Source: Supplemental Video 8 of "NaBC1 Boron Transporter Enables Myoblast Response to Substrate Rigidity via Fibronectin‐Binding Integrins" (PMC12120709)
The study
The authors grow C2C12 mouse myoblasts on polyacrylamide hydrogels of three stiffnesses (soft 0.5 kPa, medium 9 kPa, rigid 35 kPa) coated with an adhesion protein (fibronectin or laminin-111). They add soluble boron (0, 0.59 or 1.47 mM, as borax) to stimulate the boron transporter NaBC1, and test whether this affects how cells sense stiffness.

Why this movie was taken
It is one of nine movies, apparently all from the live actin flow measurements. Cells were transfected with LifeAct, a fluorescent label for filamentous actin (shown in grey; LifeAct-GFP according to the methods), and imaged 24 h after seeding on a confocal microscope with a 40x oil objective. Single panel, one frame every 2 s for about 4 min; clock printed top right, scale bar 20 µm. The caption does not give the stiffness, coating or boron dose for this file, so the condition is unknown.

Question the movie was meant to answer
How, if at all, does the actin at the cell edge move over a few minutes in this culture condition?

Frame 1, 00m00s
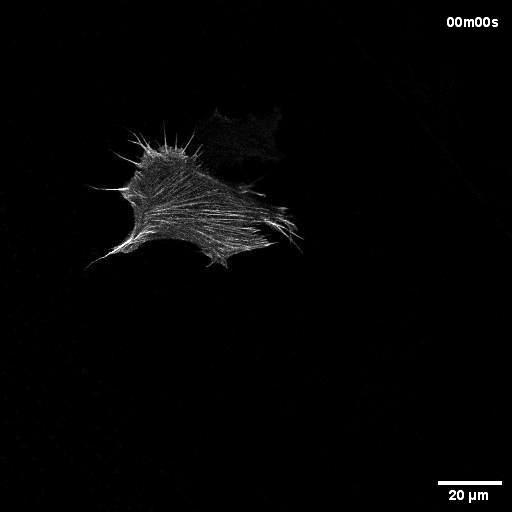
This C2C12 myoblast, 24 h after seeding, is well spread and probably under contractile tension, with its LifeAct-labelled actin arranged as several distinct networks. Long, nearly parallel stress fibres cross the cell body and end along a serrated margin, where integrin adhesions probably anchor them, though adhesions are not labelled here. Concave edges between anchored corners, one drawn into a bright, actin-rich tapering process, fit a cortex pulled taut between attachment points. On the rounded lobe, a narrow, actin-rich rim bears radiating filopodia several micrometres long, bundles that probe the matrix; thicker spikes elsewhere could be filopodia or retraction fibres left by a withdrawing edge. A faint neighbour beside this lobe probably expresses little LifeAct.

In adherent cells generally, actin assembles at the edge while membrane resistance and myosin II drive it rearward. Integrins, linked to actin through talin and vinculin, act as a clutch: engagement transmits force to the matrix and slows the flow. Matrix stiffness and ligand tune that engagement, and the study asks whether stimulating NaBC1 does too. Organised stress fibres suggest substantial adhesion, but cannot identify this gel or boron dose. One frame shows architecture only; whether the edge advances, withdraws or flows inward remains to be seen.

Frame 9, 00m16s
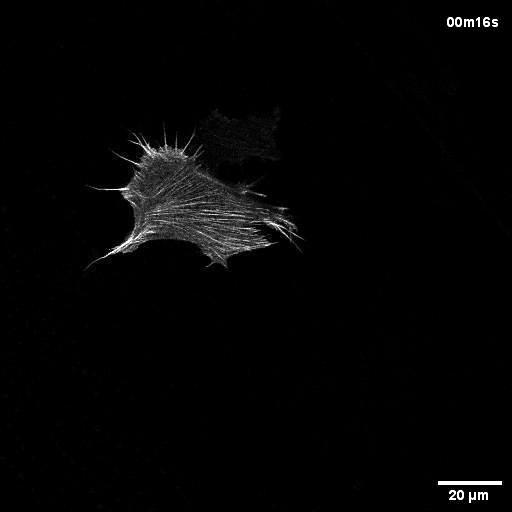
The myoblast holds its shape over these 16 s, so protrusion and pulling forces are close to balanced around its edge. The filopodia on the rounded lobe keep their number, angles and approximate lengths, and the serrated margin and concave edges stay put. Filopodia growing in other cells often add about 0.1 µm per second, which would lengthen them here by more than 1 µm. These are therefore probably paused, with tip assembly matching rearward pull, or are stuck to the matrix; the latter would also fit retraction fibres. Tiny shifts at the outermost tips are too small to call growth.

The stress fibres also keep their layout, as expected if their ends are firmly anchored and tension is steady. A still outline does not mean still actin: filaments could be assembling at the rim and flowing inward at equal rates. The rim's fine texture varies, but no feature can be followed inward with confidence, so flow speed and clutch engagement remain open.

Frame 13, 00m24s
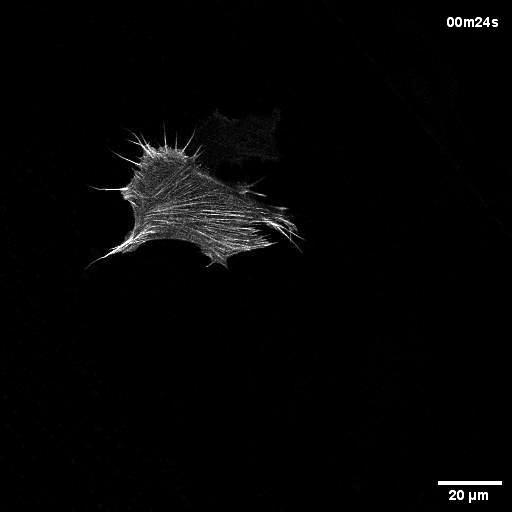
The myoblast did not visibly change in these 8 s, so the near-balance of forces now spans 24 s. The rim of the rounded lobe neither advances nor withdraws, its filopodia keep their angles and approximate lengths, and the stress fibres still end at the same serrated margin. Tiny differences at the outermost tips do not build in one direction, so they are not growth or retraction.

This stability sets only a loose limit on the actin beneath. Rearward flow in other spreading cells often runs at roughly 10 to 100 nm per second, or about 0.1 to 0.8 µm over this interval. The slow end would be hard to see here, while the fast end could be missed in a uniform rim without traceable marks. A well-engaged clutch slowing the flow is therefore possible, but so is steady assembly matched by inward flow.

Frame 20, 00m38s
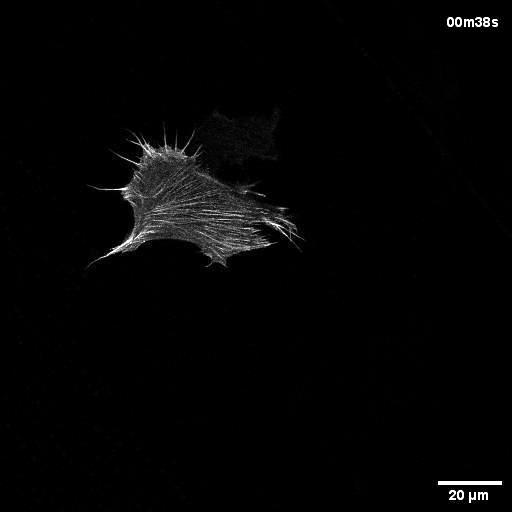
The myoblast keeps its footing and its overall shape to 38 s, but single protrusions have begun to move. The rounded lobe neither spreads nor withdraws, its filopodia keep their bases and angles, and the stress fibres still run to the same serrated margin. Persistent fibre positions fit stable end anchorage, although actin and myosin subunits can exchange within a fibre without moving it.

The upper of the two spikes on the margin below the faint neighbour is pivoting about its base toward the spike beside it, by about 5° since the start and 2° in these 14 s. A bundle held at both ends would not swing, so its tip is probably free. In other cells, twisting of the actin shaft makes free filopodia sweep (PMC8960877), though a shifting base could do the same here. LifeAct is about 10% dimmer in both cells than at 24 s, yet brighter than at the start, so focus is likelier than bleaching.

With no bright feature traceable inward from the rim, slow, clutch-restrained flow and faster flow balanced by assembly both remain possible.

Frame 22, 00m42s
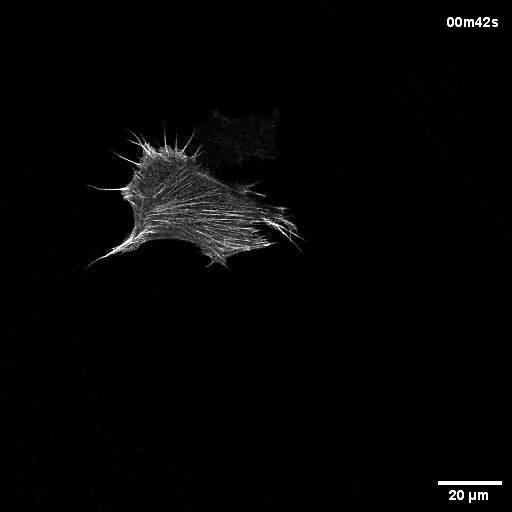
The myoblast shows no clear change over these 4 s, so its edge as a whole has stayed in near-balance for 42 s. The lobe's filopodia keep their bases, angles and approximate lengths, and the stress fibres still end at the same serrated margin. The spike below the faint neighbour has turned by only about 1° more, as its slow pivot predicts, with no sign of retraction.

Fibres in the fan beside the lobe vary slightly in brightness without shifting or lengthening, which is more likely focus or noise than assembly. At the flow rates quoted earlier, rim actin would move only about 0.04 to 0.4 µm in this time, so this interval cannot separate a well-engaged clutch from faster flow balanced by assembly.

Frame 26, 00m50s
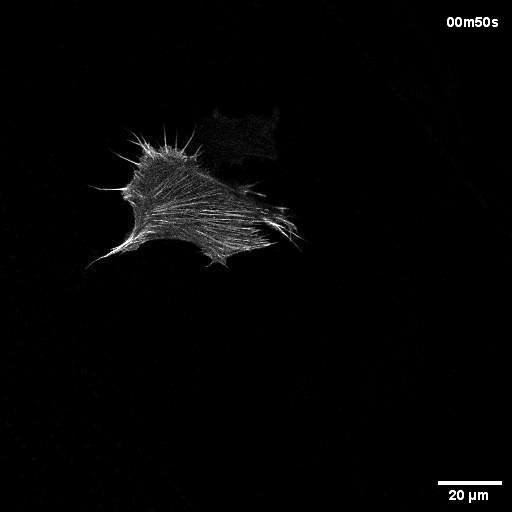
The myoblast's outline is still nearly fixed at 50 s, but one filopodium is slowly being drawn in. On the lobe's outer flank, a long filopodium has a bend partway along its shaft, and that bend has crept about 0.7 µm toward the cell since the start, about 0.15 µm of it in these 8 s. A landmark on the shaft moving inward suggests that actin is being pulled rearward there at 10 to 20 nm per second, although a bend could also travel along a shaft that stays put.

The lobe's other filopodia have not grown. At the 0.1 µm per second quoted earlier, a freely growing one would have gained about 5 µm, so they are probably paused or held by the matrix. The splayed bundles beyond the serrated margin keep their crossings and curvature. Relaxing tension or a detaching tip would probably let them recoil or swing, so their ends are probably still anchored.

The lobe's rim carries no mark that can be followed inward. A filopodium can hold its length while its core moves rearward, so the fixed outline still does not show how strongly the clutch is engaged.

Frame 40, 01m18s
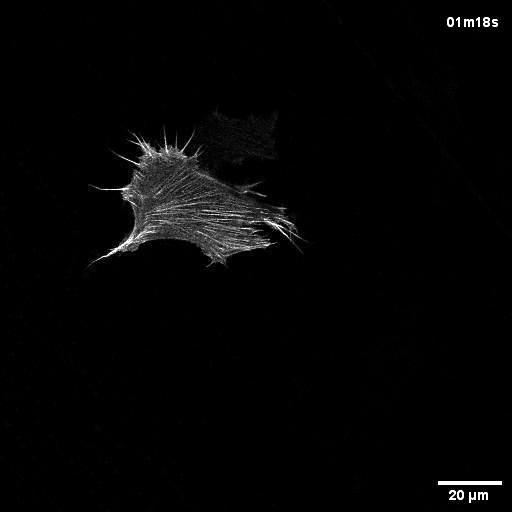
The myoblast keeps protrusion and pulling near balance overall through 78 s, but its rim is gently rearranging the filopodia. The longest filopodium on the lobe's side toward the faint neighbour has slid its base sideways by about 0.4 µm since the start, toward the crown of the lobe, while its outer shaft moved only half as far. The inner of the two nearly parallel filopodia on the opposite shoulder has shifted about 0.3 µm toward its partner. In other cells, filopodia embedded in a flowing lamellipodium drift sideways and collide (PMC7296148), so slow movement of the rim actin is a possible cause, with the outer shafts held back by the matrix.

Between filopodia the rim has shifted by less than 1 µm. The flank filopodium's bend has moved inward by a further 0.2 µm, and the spike below the neighbour has turned by another 2°.

In many spreading cells, inward flow becomes visible as curved actin arcs move back from the edge. No such arc can be followed here, and the fan of fibres behind the lobe keeps its layout. That weakens the case for fast, coherent flow of these larger bundles, but a fine rim meshwork could still flow undetected, so clutch engagement remains unresolved.

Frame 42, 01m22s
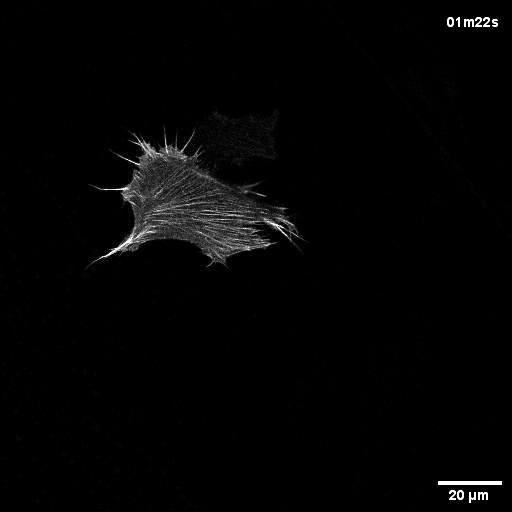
The myoblast did not measurably change in these 4 s, so its edge as a whole has stayed near force balance for 82 s. The slow drifts of the filopodia would add less than 0.1 µm each here. The stress fibres still end along the same serrated margin, as expected if their anchorage and tension are steady.

The faint end of the tapering process wavers by about 0.5 µm in either direction from one frame to the next, while the brighter shaft behind it has not shifted. Flicker of a dim tip is therefore more likely than extension. The splayed bundles' faint ends also vary in brightness without recoiling.

Rim actin moving at 10 to 100 nm per second would travel at most 0.4 µm in this time, so the interval adds nothing to decide how strongly the clutch restrains flow.

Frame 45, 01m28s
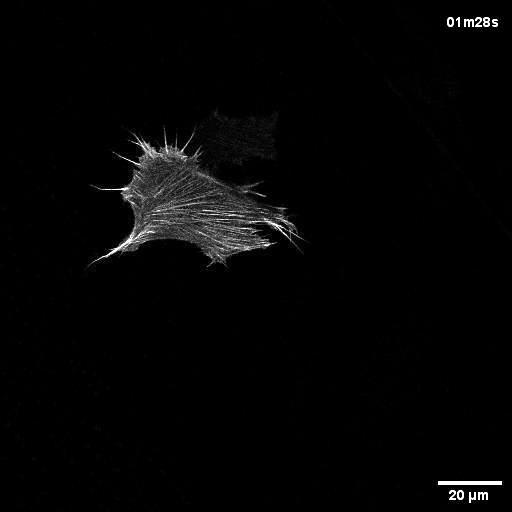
The myoblast shows no new movement in these 6 s, so protrusion and pulling at its edge as a whole have stayed near balance for 88 s. The stress fibres still end at the same serrated margin, which fits stable anchorage under steady tension.

The tapering process's faint tip keeps wavering by about half a micrometre while its bright shaft stays put, so it is neither extending nor retracting. The filopodium on the lobe's outer flank is different: its bend now lies about 0.9 µm closer to the cell than at the start. At that slow pace it would move less than 0.1 µm in these 6 s, too little to resolve, so the apparent shortening belongs to a gradual inward pull rather than to a separate event.

Actin flowing at the rates quoted earlier would move about 0.06 to 0.6 µm in these 6 s. With no rim feature to follow inward, clutch-restrained flow and faster flow matched by assembly both remain possible.

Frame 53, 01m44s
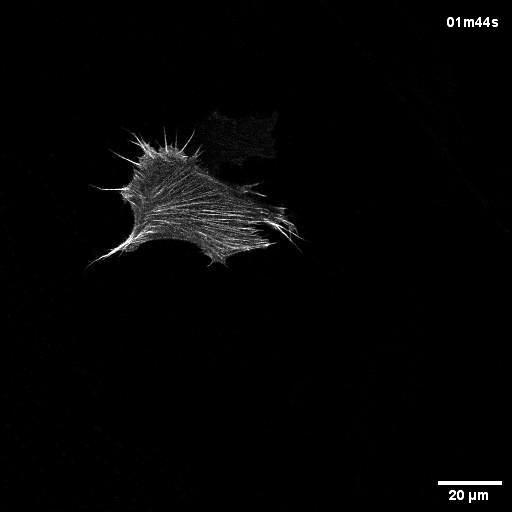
The myoblast's outline holds over these 16 s, so protrusion and pulling at its edge as a whole have stayed near balance for 104 s. Its filopodia go on drifting slowly. The flank filopodium's bend has moved about 0.1 µm farther in and its tip has not grown back out, which fits a continuing slow pull. The two neighbouring filopodia on the lobe's shoulder, starting about 1.5 µm apart along their shafts, are now separated by little more than 1 µm.

The splayed bundles beyond the serrated margin look up to about 1 µm shorter at their faint ends, but their brighter shafts and crossings have not recoiled. The fibres and the faint neighbour have also dimmed by under a tenth without falling below their starting brightness, so a small focus change explains this better than detachment or filament loss.

At the rates quoted earlier, rim actin would move about 0.2 to 1.6 µm in this time. The upper end should be visible if a distinct mark travelled inward, but none can be followed, so clutch engagement remains unresolved.

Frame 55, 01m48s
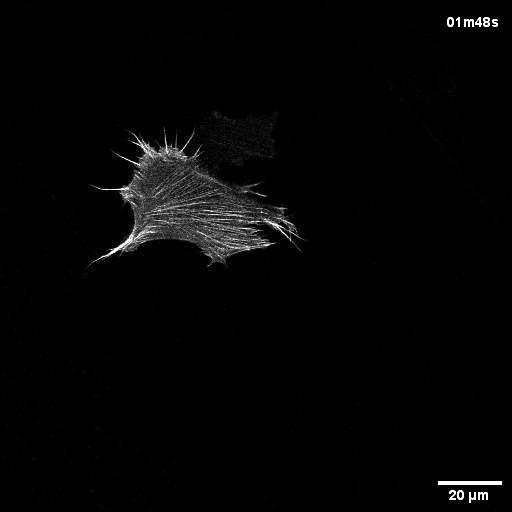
The myoblast did not visibly change in these 4 s, so protrusion and pulling have stayed near balance for 108 s. The lobe's filopodia keep their bases, angles and approximate lengths, and the stress fibres still end at the same serrated margin, as expected if anchorage and tension are steady.

The splayed bundles, whose faint ends looked shorter at 01m44s, show no further shortening, and their crossings stay put. This supports dim-tip flicker over detachment, since a released bundle under tension would probably recoil within seconds. The fan of fibres behind the lobe looks slightly crisper without shifting or lengthening, more likely a small focus change than new assembly.

Rim actin at the rates quoted earlier would move only about 0.04 to 0.4 µm here, so this interval cannot show how strongly the clutch restrains flow.

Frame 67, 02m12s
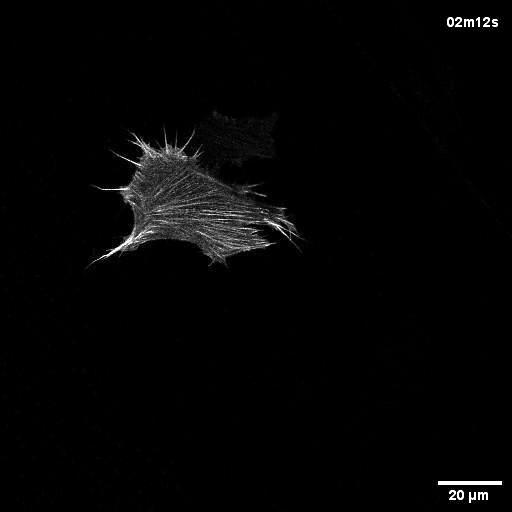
The myoblast held its overall shape for another 24 s, so assembly and pulling have stayed near balance for 132 s. The lobe's rim is still within about 1 µm of its starting position, which lowers the limit on its average net speed to roughly 8 nm per second. The stress fibres and splayed bundles keep their layout, as expected under stable anchorage.

The flank filopodium keeps being drawn in. Its tip and its bend have both moved about 0.2 to 0.3 µm closer to the cell, so the shaft is probably moving inward as a unit at about 10 nm per second rather than only losing actin at its tip. The paired filopodia on the lobe's shoulder have closed in by a similar amount. The faint neighbour is shifting too: since the start its far margin has drawn back by about 0.8 µm, while the margin facing the bright cell's spikes has advanced about as far.

At the rates quoted earlier, rim actin would move about 0.2 to 2.4 µm here. Bright patches along the rim vary in intensity without moving inward, which gives no support for fast flow of coarse structures, though a fine meshwork could still slip past unseen.

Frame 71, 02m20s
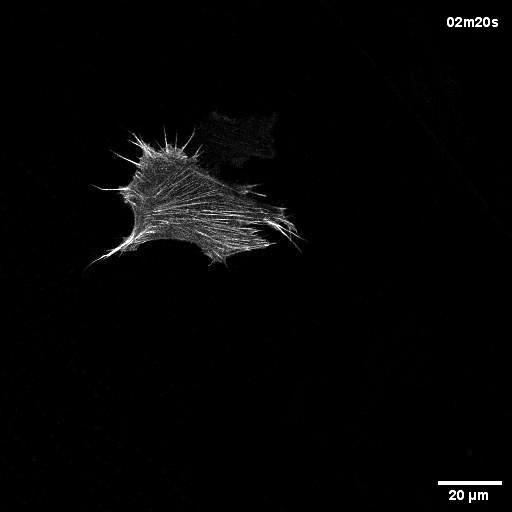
The myoblast did not clearly change over these 8 s, so protrusion and pulling at its edge as a whole have stayed near balance for 140 s. At its slow pace the flank filopodium would be drawn in by less than 0.1 µm here, so its apparent stillness does not show that the pull has stopped. The spike below the faint neighbour has turned by another 1 to 2°, about 14° since the start.

The stress fibres still end along the same serrated margin, and the splayed bundles and tapering process neither recoil nor extend, as expected if anchorage and tension are steady. Fibres in the fan behind the lobe stand out slightly more without shifting or lengthening, so a small focus change is more likely than new assembly.

At the rates quoted earlier, rim actin would move about 0.08 to 0.8 µm here. With no patch traceable inward, slow, clutch-restrained flow and faster flow of a fine meshwork balanced by assembly both remain possible.

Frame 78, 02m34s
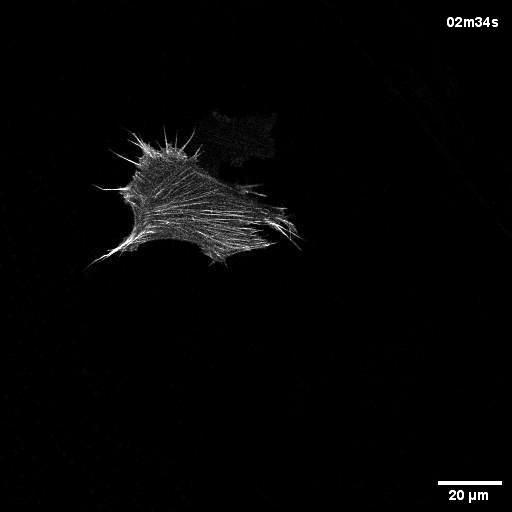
The myoblast's outline holds over these 14 s, so protrusion and pulling at its edge as a whole have stayed near balance for 154 s. The stress fibres still end at the same serrated margin, as expected if anchorage and tension are steady. The splayed bundles and tapering process also keep their shafts in place to within about 0.3 µm, with no recoil to suggest a failing attachment.

The flank filopodium has been drawn in by another 0.2 µm, bend and tip together, which brings its bend about 1.5 µm closer to the cell than at the start. Dimming of a faint tip would not move the bend, so this is real movement. The spike below the faint neighbour has turned by 2 to 3° more. One of the two short spikes at the cell's lower corner has also receded by nearly 1 µm since the start, so small protrusions are being lost or pulled in there too.

At the rates quoted earlier, rim actin would move about 0.14 to 1.4 µm here. No patch or arc can be followed inward, so the clutch's engagement is still unresolved.

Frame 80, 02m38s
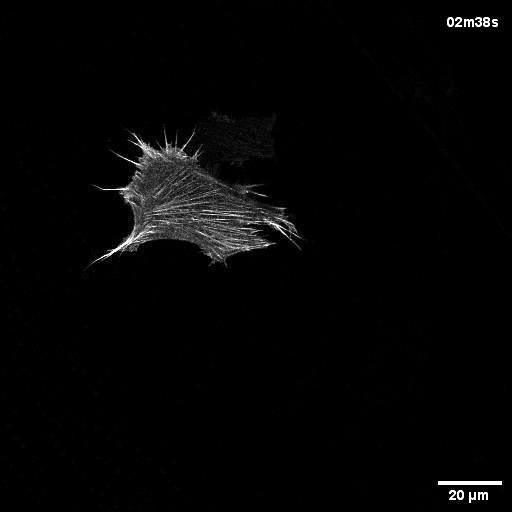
The myoblast did not visibly change in these 4 s, so protrusion and pulling at its edge as a whole have stayed near balance for 158 s. The lobe's filopodia keep their bases, angles and approximate lengths over this short step, and the stress fibres and splayed bundles still hold their layout, as expected if their anchorage and tension are steady.

The flank filopodium's slow inward pull would add only about 0.04 µm here, too little to see. The tapering process's dim tip wavers by about half a micrometre while its bright shaft stays put, repeating its earlier flicker rather than establishing growth. Fibres in the fan stand out slightly more without moving, probably because of focus.

Rim actin at the rates quoted earlier would move only about 0.04 to 0.4 µm here, so this interval does not show how strongly the clutch restrains flow.

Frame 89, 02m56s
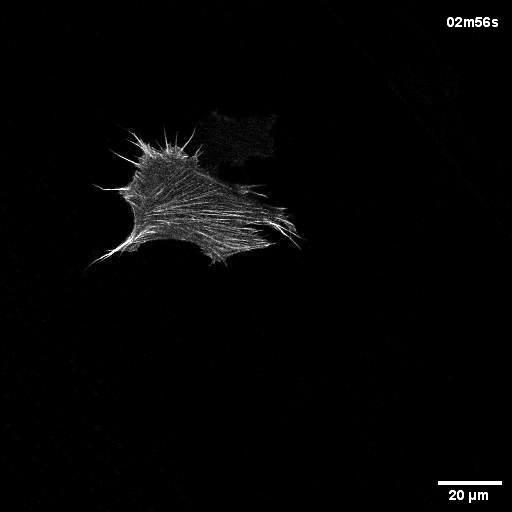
Two filopodia on the myoblast's lobe have come together. The nearly parallel pair on the shoulder, about 1.5 µm apart along their shafts at the start, was still separable by about 0.7 µm at 02m38s and by 02m56s can no longer be told apart. In other cells, filopodia carried sideways in the rim collide and merge like a zipper (PMC7296148). Because the inner one was also shortening, it may partly have been lost rather than fused.

Elsewhere the cell held its shape, so protrusion and pulling have stayed near balance for 176 s. The lobe's rim remains within about 1 µm of where it started, and the stress fibres and splayed bundles hold their layout. The spike below the faint neighbour has now turned about 20° since the start. The flank filopodium's bend has crept in by a further 0.1 µm. The fan's fibres and the faint neighbour are dimmer but still brighter than at the start, so focus is likelier than bleaching or filament loss.

At the rates quoted earlier, rim actin would move about 0.18 to 1.8 µm here. No patch or arc can be followed inward, so clutch engagement remains unresolved.

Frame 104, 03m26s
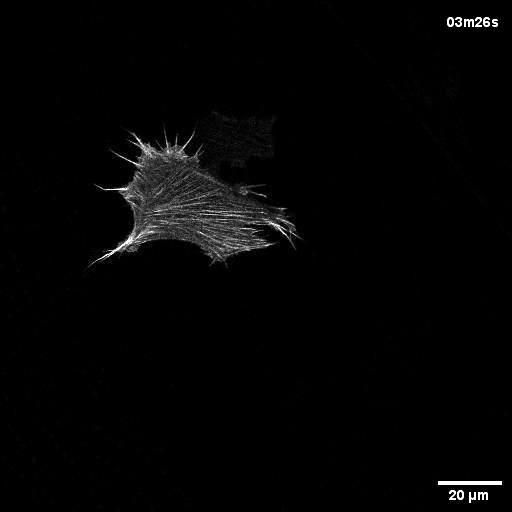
The myoblast has probably lost its grip at one attachment, and the bundle there is giving way over tens of seconds. From about 03m00s, the longest splayed bundle beyond the serrated margin swung its outer shaft toward the cell by about 1 µm in roughly 14 s, then crept to about 1.3 µm by 03m26s, turning about 12° to a steeper angle. Unlike tip flicker, this change includes the outer shaft and persists.

The fastest part ran at 70 to 80 nm per second, within the range of flow rates quoted earlier, so speed alone does not separate recoil from inward pulling. The long stillness before it and the sudden onset favour an anchor that slipped under tension, with strain released slowly. My earlier reading of stable anchorage therefore no longer holds for this bundle, although the stress fibres elsewhere keep their layout.

Small actin patches at the base of the tapering process and beneath the faint neighbour look rounder and brighter, possibly local ruffling. The spike below the neighbour has stopped turning. The lobe's rim shows no traceable inward flow, so clutch engagement there remains unresolved.

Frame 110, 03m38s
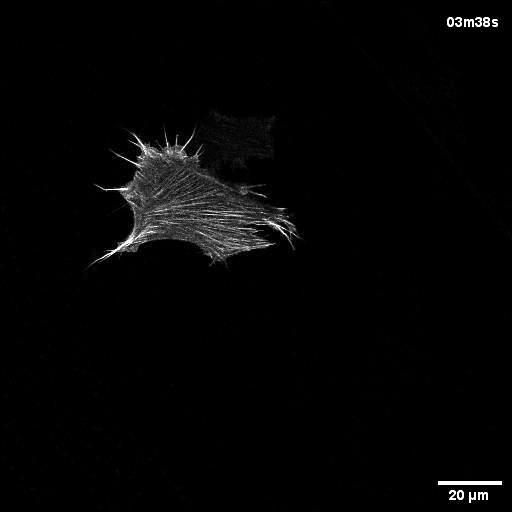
The myoblast's displaced bundle slipped a second time before it settled. Its outer shaft moved another 0.5 µm toward the cell at about 03m28s to 03m32s, reaching 1.8 µm in all, and then held. Two quick moves with slower creep between them look like stick-slip, in which an anchor grips, gives way and grips again, though adhesions are not labelled here. The neighbouring bundles and stress fibres keep their positions to within about 0.3 µm, so there is no sign that the loss is spreading along the serrated margin.

A thin, faint spike also appears on the concave edge between the flank filopodium and the tapering process at about 03m30s. It shows up at nearly its full length of 6 to 8 µm within a few seconds, far too fast for ordinary filopodial growth, which averaged 67 nm per second in HeLa cells (PMC6689027). An existing process probably swung down into the imaged plane.

The small actin patch at the base of the tapering process looks flatter and more ragged, which could be turnover of a small ruffle. Rim actin would move about 0.12 to 1.2 µm here at the rates quoted earlier, and no mark can be followed inward, so clutch engagement remains unresolved.

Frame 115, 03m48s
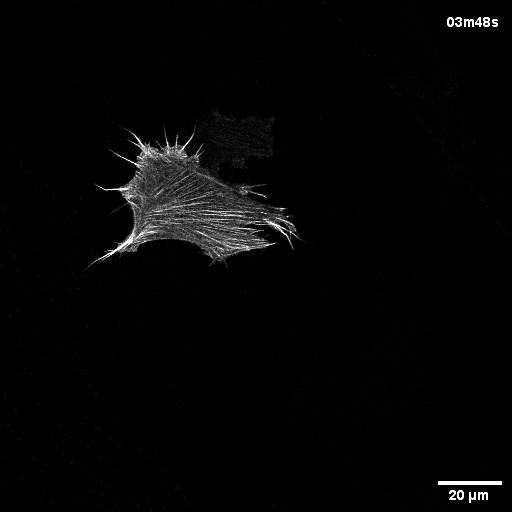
The myoblast stays near force balance over these 10 s, with no second attachment visibly giving way. The displaced bundle creeps at most another 0.2 µm and has otherwise held since about 03m32s. That pause fits the release of stored strain better than a sustained inward pull. The serrated margin holds still, so its anchors are probably carrying the load without slipping.

The thin spike on the concave edge becomes two to three times brighter without lengthening, which again suggests a process settling into the imaged plane or filling with actin rather than growing at its tip.

The lobe's rim remains within about 1 µm of its starting position after 228 s, lowering the limit on its average net speed to roughly 4 nm per second. The flank filopodium's bend has come in by another 0.1 µm. The ragged patch beside the tapering process shows no progressive change, so turnover of a ruffle there remains unproven.

Rim actin would move about 0.1 to 1 µm here at the rates quoted earlier. No mark can be followed inward, so clutch engagement remains unresolved.

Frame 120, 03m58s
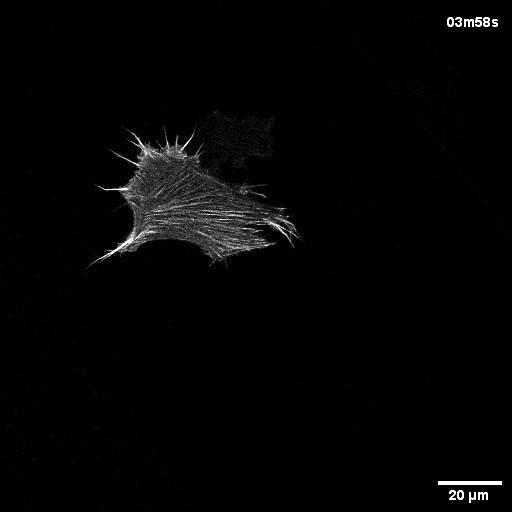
The myoblast ends these 10 s still near force balance, with the stress fibres holding their layout. The displaced bundle drifts back outward by about 0.3 µm but keeps its steeper angle, so the slipped attachment has not visibly destabilised those around it. The thin spike on the concave edge fades as LifeAct dims across the whole cell, which fits a process lying partly out of focus.

Over the full 238 s, the cell body and the lobe's rim stayed almost in place while the protrusions changed one by one. The flank filopodium was drawn in by about 2 µm, bend and tip together, at roughly 8 to 10 nm per second. Two shoulder filopodia came together, one spike pivoted by about 20°, one splayed bundle slipped by nearly 2 µm, and a thin spike came into view. This cell is therefore well anchored but not quiescent.

No coarse arcs flow inward, and the rim's visible texture keeps its place. Fine rim actin could still be moving under the fixed outline, but without the gel and boron dose, this cell alone cannot link its stability to stiffness or NaBC1.

